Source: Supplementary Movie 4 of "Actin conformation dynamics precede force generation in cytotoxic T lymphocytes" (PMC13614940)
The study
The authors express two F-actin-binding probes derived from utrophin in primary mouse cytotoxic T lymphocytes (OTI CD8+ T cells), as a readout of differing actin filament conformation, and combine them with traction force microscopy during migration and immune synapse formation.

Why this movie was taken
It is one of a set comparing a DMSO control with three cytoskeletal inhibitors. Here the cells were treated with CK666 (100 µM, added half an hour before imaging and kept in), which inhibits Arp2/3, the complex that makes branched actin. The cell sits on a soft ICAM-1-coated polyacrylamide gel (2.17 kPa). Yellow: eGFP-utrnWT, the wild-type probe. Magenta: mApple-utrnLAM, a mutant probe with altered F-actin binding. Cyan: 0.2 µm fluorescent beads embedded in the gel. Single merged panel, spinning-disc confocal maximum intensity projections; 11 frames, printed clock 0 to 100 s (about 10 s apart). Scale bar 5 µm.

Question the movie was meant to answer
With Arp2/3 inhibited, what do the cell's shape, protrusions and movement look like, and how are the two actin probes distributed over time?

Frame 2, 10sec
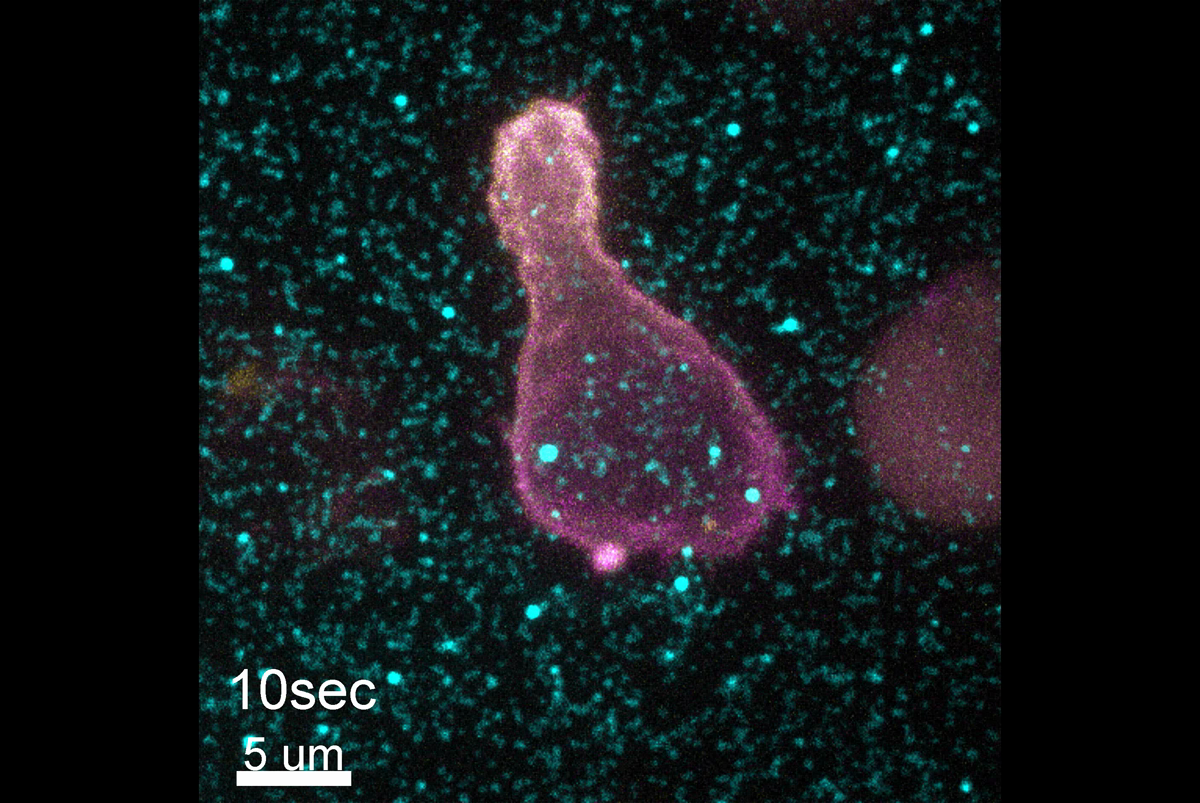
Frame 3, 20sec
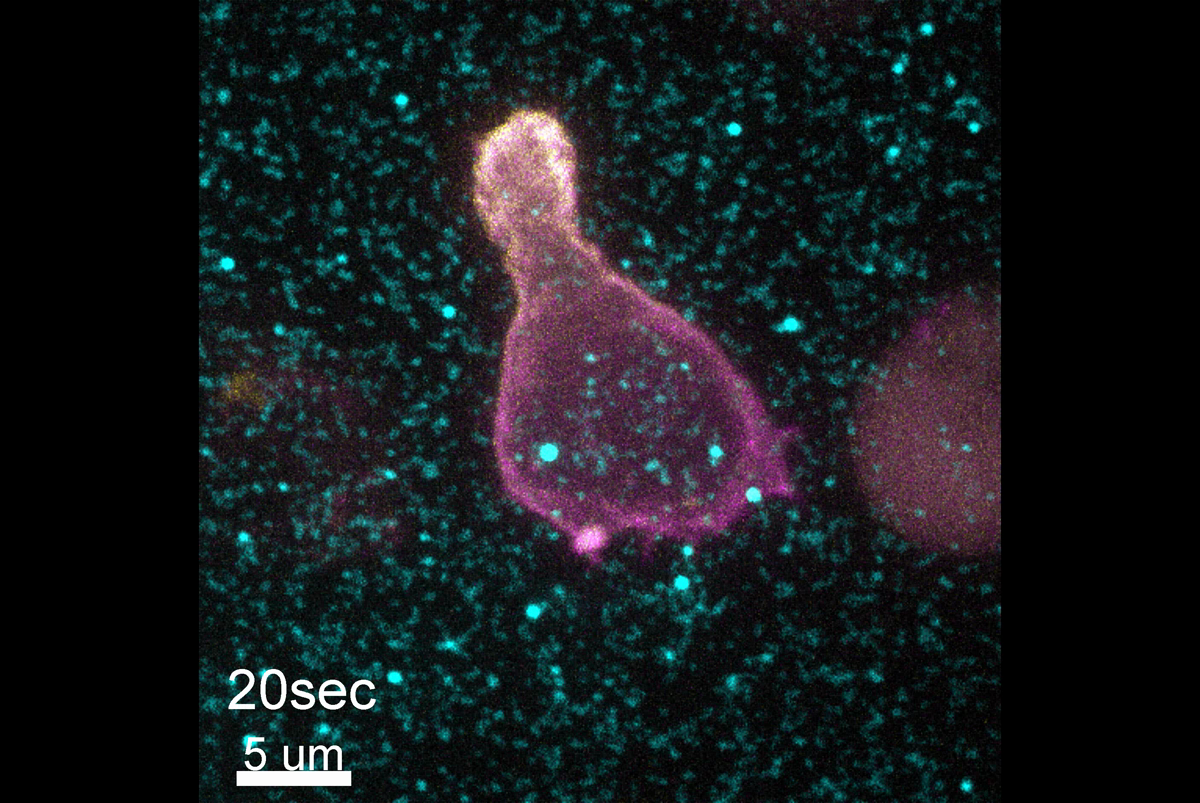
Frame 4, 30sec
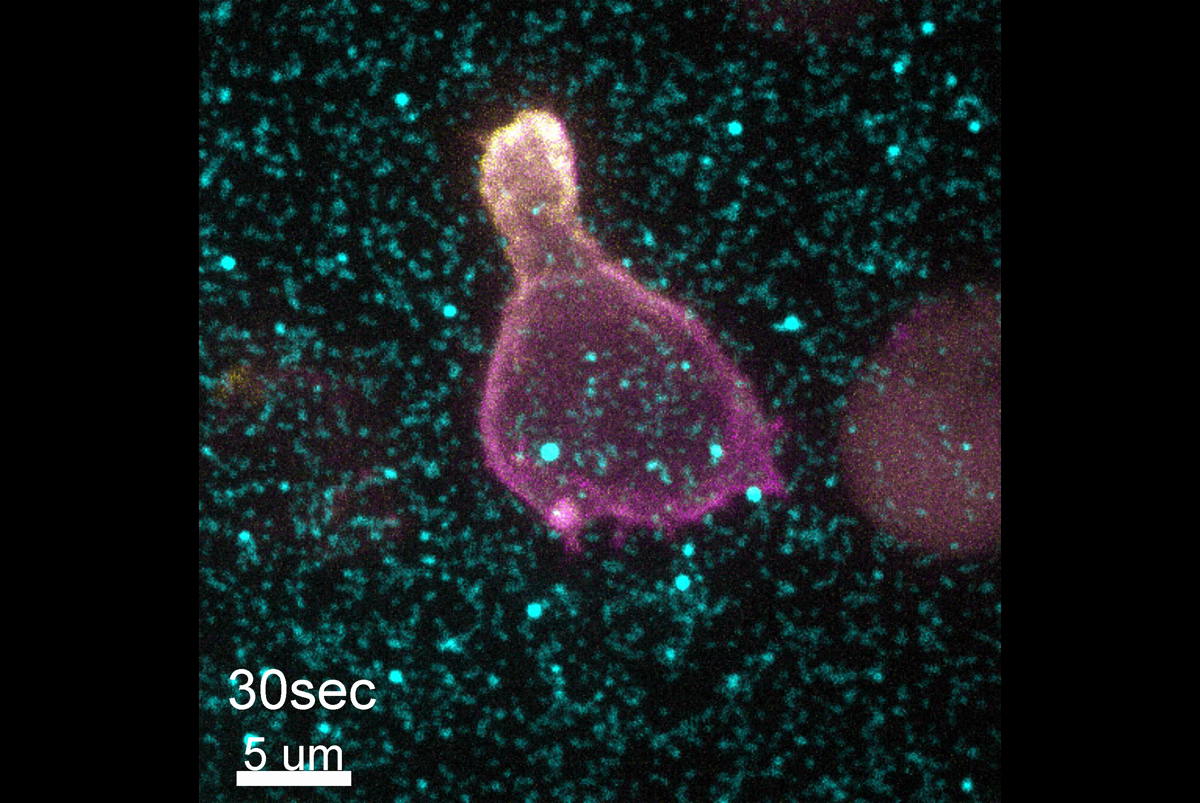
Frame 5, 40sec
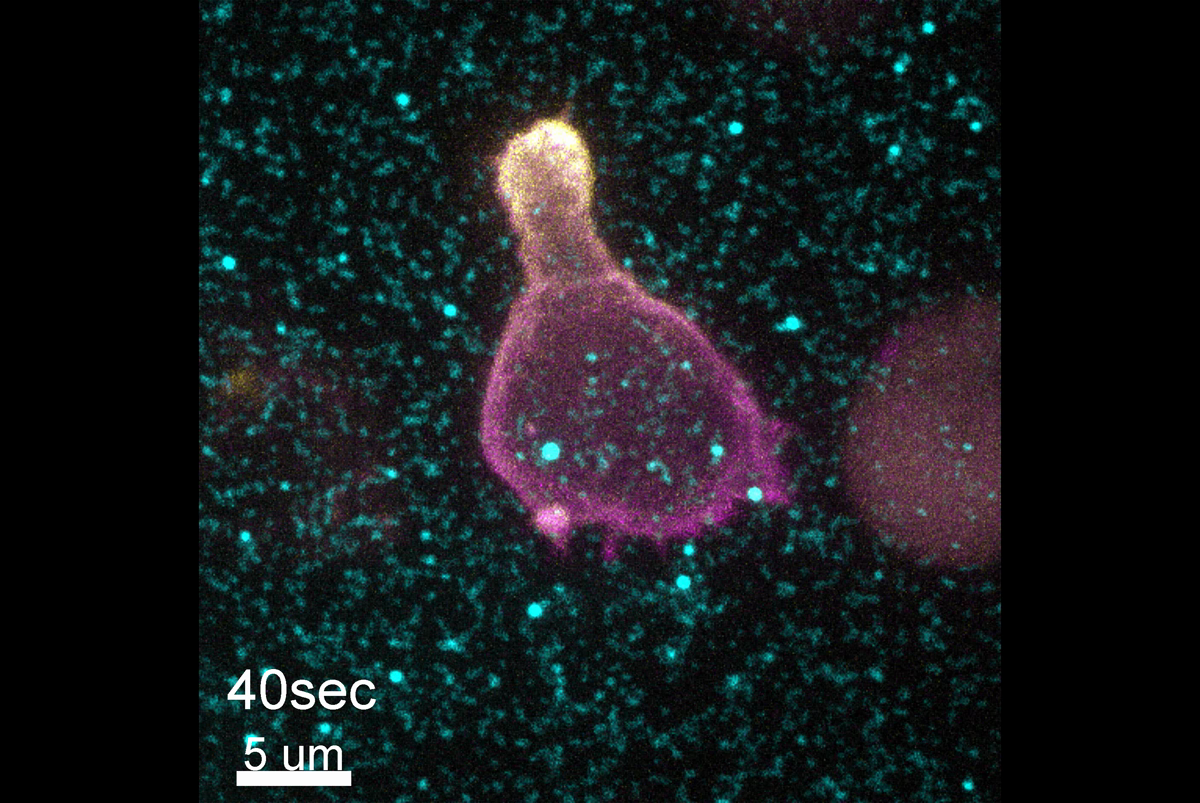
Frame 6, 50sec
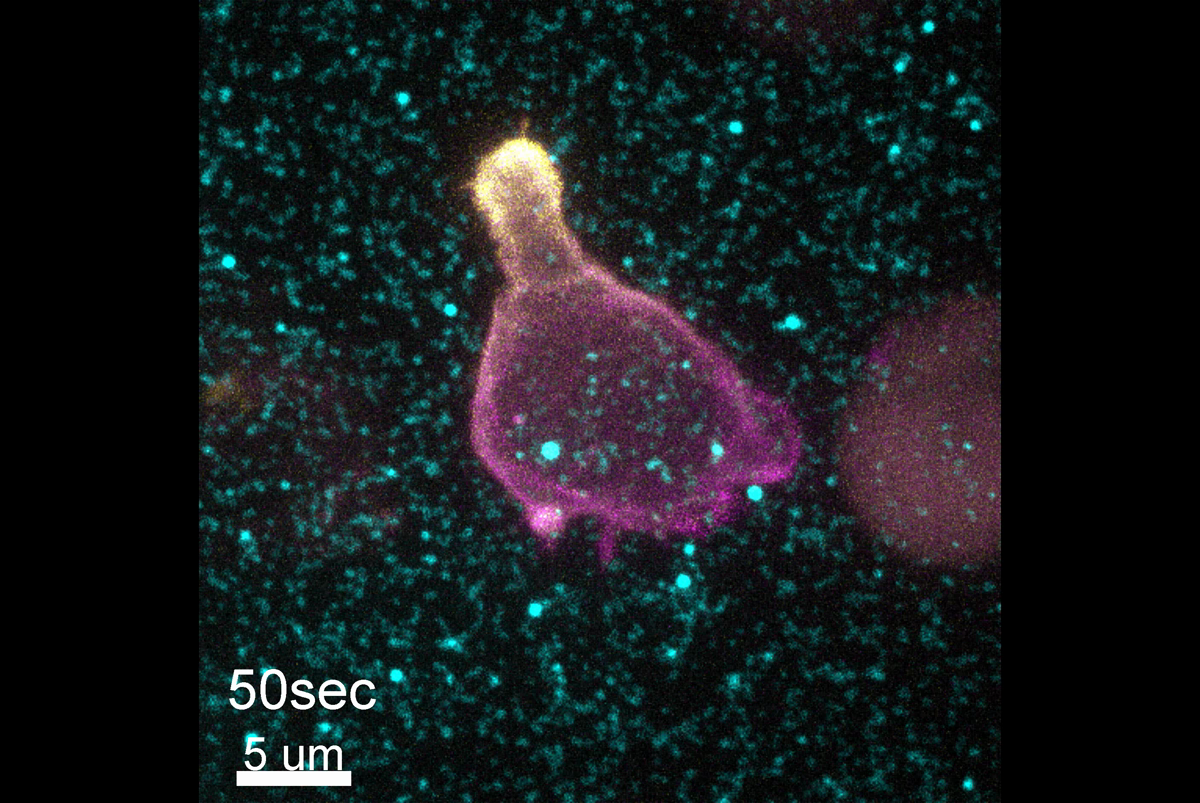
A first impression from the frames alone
Rear probe separation appears to happen in two steps: first a bright rear containing both probes, then loss of utrnLAM while utrnWT stays. Seen: the lobe is mixed at 0 s, has bright patches of both probes at about 20-40 s, and is nearly pure utrnWT by 70-100 s. The notes measured the end result (ratio about tripled, utrnLAM down about 40%) but not the order. The change also looks uneven: at 30-60 s the flank away from the neighbour is already utrnWT-dominated while the other side and the tip still hold both probes. Inference: simple crowding of cortex should raise both probes together, so a later loss of utrnLAM needs a second process, such as filaments changing state (tension, twist, decoration by other proteins), competition from utrnWT or another binder, or replacement of the filaments. utrnLAM keeps falling when the lobe stops retracting and moves outward at 90-100 s, or at least does not recover, so the state outlasts the movement.

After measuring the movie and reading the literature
Shrinking cell bulges swap one actin probe for another
In three shrinking bulges, one in each of three killer T cells, both actin probes were bright for a time and then one faded, but the balance between the probes was shifting from the start rather than in a separate second step; the cause is untested.

What could not be tested comes first: no raw channels, total-actin label or FRAP, and utrnWT is clipped late. Cause and mechanism are therefore open.

The lobe of this CK666-treated T cell shrinks about three-fold in area in 100 s. The reader's picture is partly right: tip utrnLAM rises from 114 to 139 at 30 s, holds to about 50 s and falls to 92, while utrnWT rises from 100 to about 175-180. The fall continues at 90-100 s although the tip then moves outward. Bleaching and utrnLAM saturation do not explain it.

The order "first both, then loss of one" does not hold. The WT/LAM ratio rises in every interval, 0.86 to 1.90, close to a straight line. The simplest account is two overlapping changes: packing, which raises both densities, and a steady loss of utrnLAM share. Against this, the first increment is the smallest, and clipping could hide a late acceleration. The reader's argument that packing alone cannot do it is sound; a later start of the second process is not shown.

The uneven flanks at 30-70 s are mostly an offset between channels in a moving lobe, absent in the still body. A difference at 90-100 s remains.

I measured three collapsing lobes, one in each of three cells, and the ratio shift is in all three: this one, one with SMIFH2 (0.20 to 1.84 in 60 s) and one without inhibitor on glass (0.16 to 1.40 in 105 s). The utrnLAM rise is clear in two; with SMIFH2 utrnLAM first dips and peaks only 4% above its start, and the ratio later slips back. The shift is thus not unique to CK666. Nor is shrinkage enough: the SMIFH2 cell's rear lost a quarter of its sampled area with no change in ratio, and a tail on glass shortened without yellowing, by eye. Two other rears stayed flat or drifted slightly.

Filament replacement, altered filament state and displacement by other proteins remain possible. Simple volume loss is less likely, since with SMIFH2 utrnLAM drops below the cell mean. Myosin fragments shorten binding of both probes in vitro, so myosin alone is not an obvious cause.

The paper reports the front-rear bias and the same probe order at the synapse; Supp. Fig. 3a shows one late moment. Main-figure images were unavailable. I found no time course for collapsing lobes there or in the searches. A related separation is known in Dictyostelium. A modest new case in three cells.

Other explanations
1. True two-step sequence, LAM loss beginning only after crowding (about 15%). For: LAM density holds until 50 s, then drops; the first ratio increment is small; WT clipping could hide a late acceleration. Against: the ratio rises in every interval, also early when clipping is negligible; in Movie 5 it rises 0.20, 0.32, 0.45 before the bright phase.
2. Saturation, bleaching or display scaling as cause (about 3%). Against: LAM clipping at most 1.1%, steady totals and neighbour. WT timing after about 50 s is unreadable.
3. Loss of volume with a larger unbound LAM pool (about 10%). For: final tip LAM (92) nears the body mean (75). Against: in Movie 5 lobe LAM falls to 46, below the whole-cell mean of 71; similar turnover of the two probes is reported in PMC7688639.
4. Competition from utrnWT or another binder (about 10%, may coexist). For: WT rises as LAM falls. Against WT as the competitor: in Movie 5 LAM keeps falling (114 to 55) after WT drops (183 to 77). Other binders untested.
5. LAM drawn to new protrusions elsewhere. For: whole-cell LAM nearly conserved; new protrusion from 50 s; mean body LAM rises 63 to 75. Against: LAM in the far fifth of the body shows no lasting rise (79, peak 92, 74). Not excluded.
6. Flank difference as spatial spread: mostly a motion offset between channels at 30-70 s; the 90-100 s remainder is unexplained.

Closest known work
Nearest: PMC13614940 (source, opened): same probes and cells; LAM-then-WT order at the synapse over minutes. Left as new: the same exchange in shrinking lobes of 3 migrating cells, with a density hump and a ratio that shifts from the start.
PMC7688639 (opened in passages): origin of the probes; utrnLAM more frontward than utrnWT in neutrophil-like cells; HMM shortens dwell of both WT and LAM. Differs: front/rear comparison; no lobe time course in the passages read.
PMC3192770 (opened in passages), Dictyostelium: a myosin S1 probe is enriched on stretched and retracting cortex and accumulates before actin on aspiration. Same kind: a state-sensitive probe and actin density part in time. Differs: other probe, organism and imposed stretch.
PMC2275727: abstract only; actin-binding domains direct location.
Six topic searches and one title search returned no paper on these two probes in collapsing lobes; the search covers only open titles and abstracts.

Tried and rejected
Searched for a break in the ratio (linear and log fits, increments): none seen, with low power from 11 points and late WT clipping. First masks enclosed halo and were replaced. Saturation, bleaching and drift do not explain the LAM fall. Channel offset explains most of the 30-70 s flank difference. LAM shift to the far body: no lasting rise. Movie 3 at 100 s (0.69) comes from an enlarged mask and is discounted. The Movie 1 box hits my row limit at 15-75 s and follows a thin tail after about 135 s, so its edge position is not usable. My first draft said that collapse, not treatment, goes with the exchange; narrowed, because the Movie 5 rear shrank without it. Not run: measurement of the Movie 1 right tail, an exhaustive count of collapses, Movie 8.

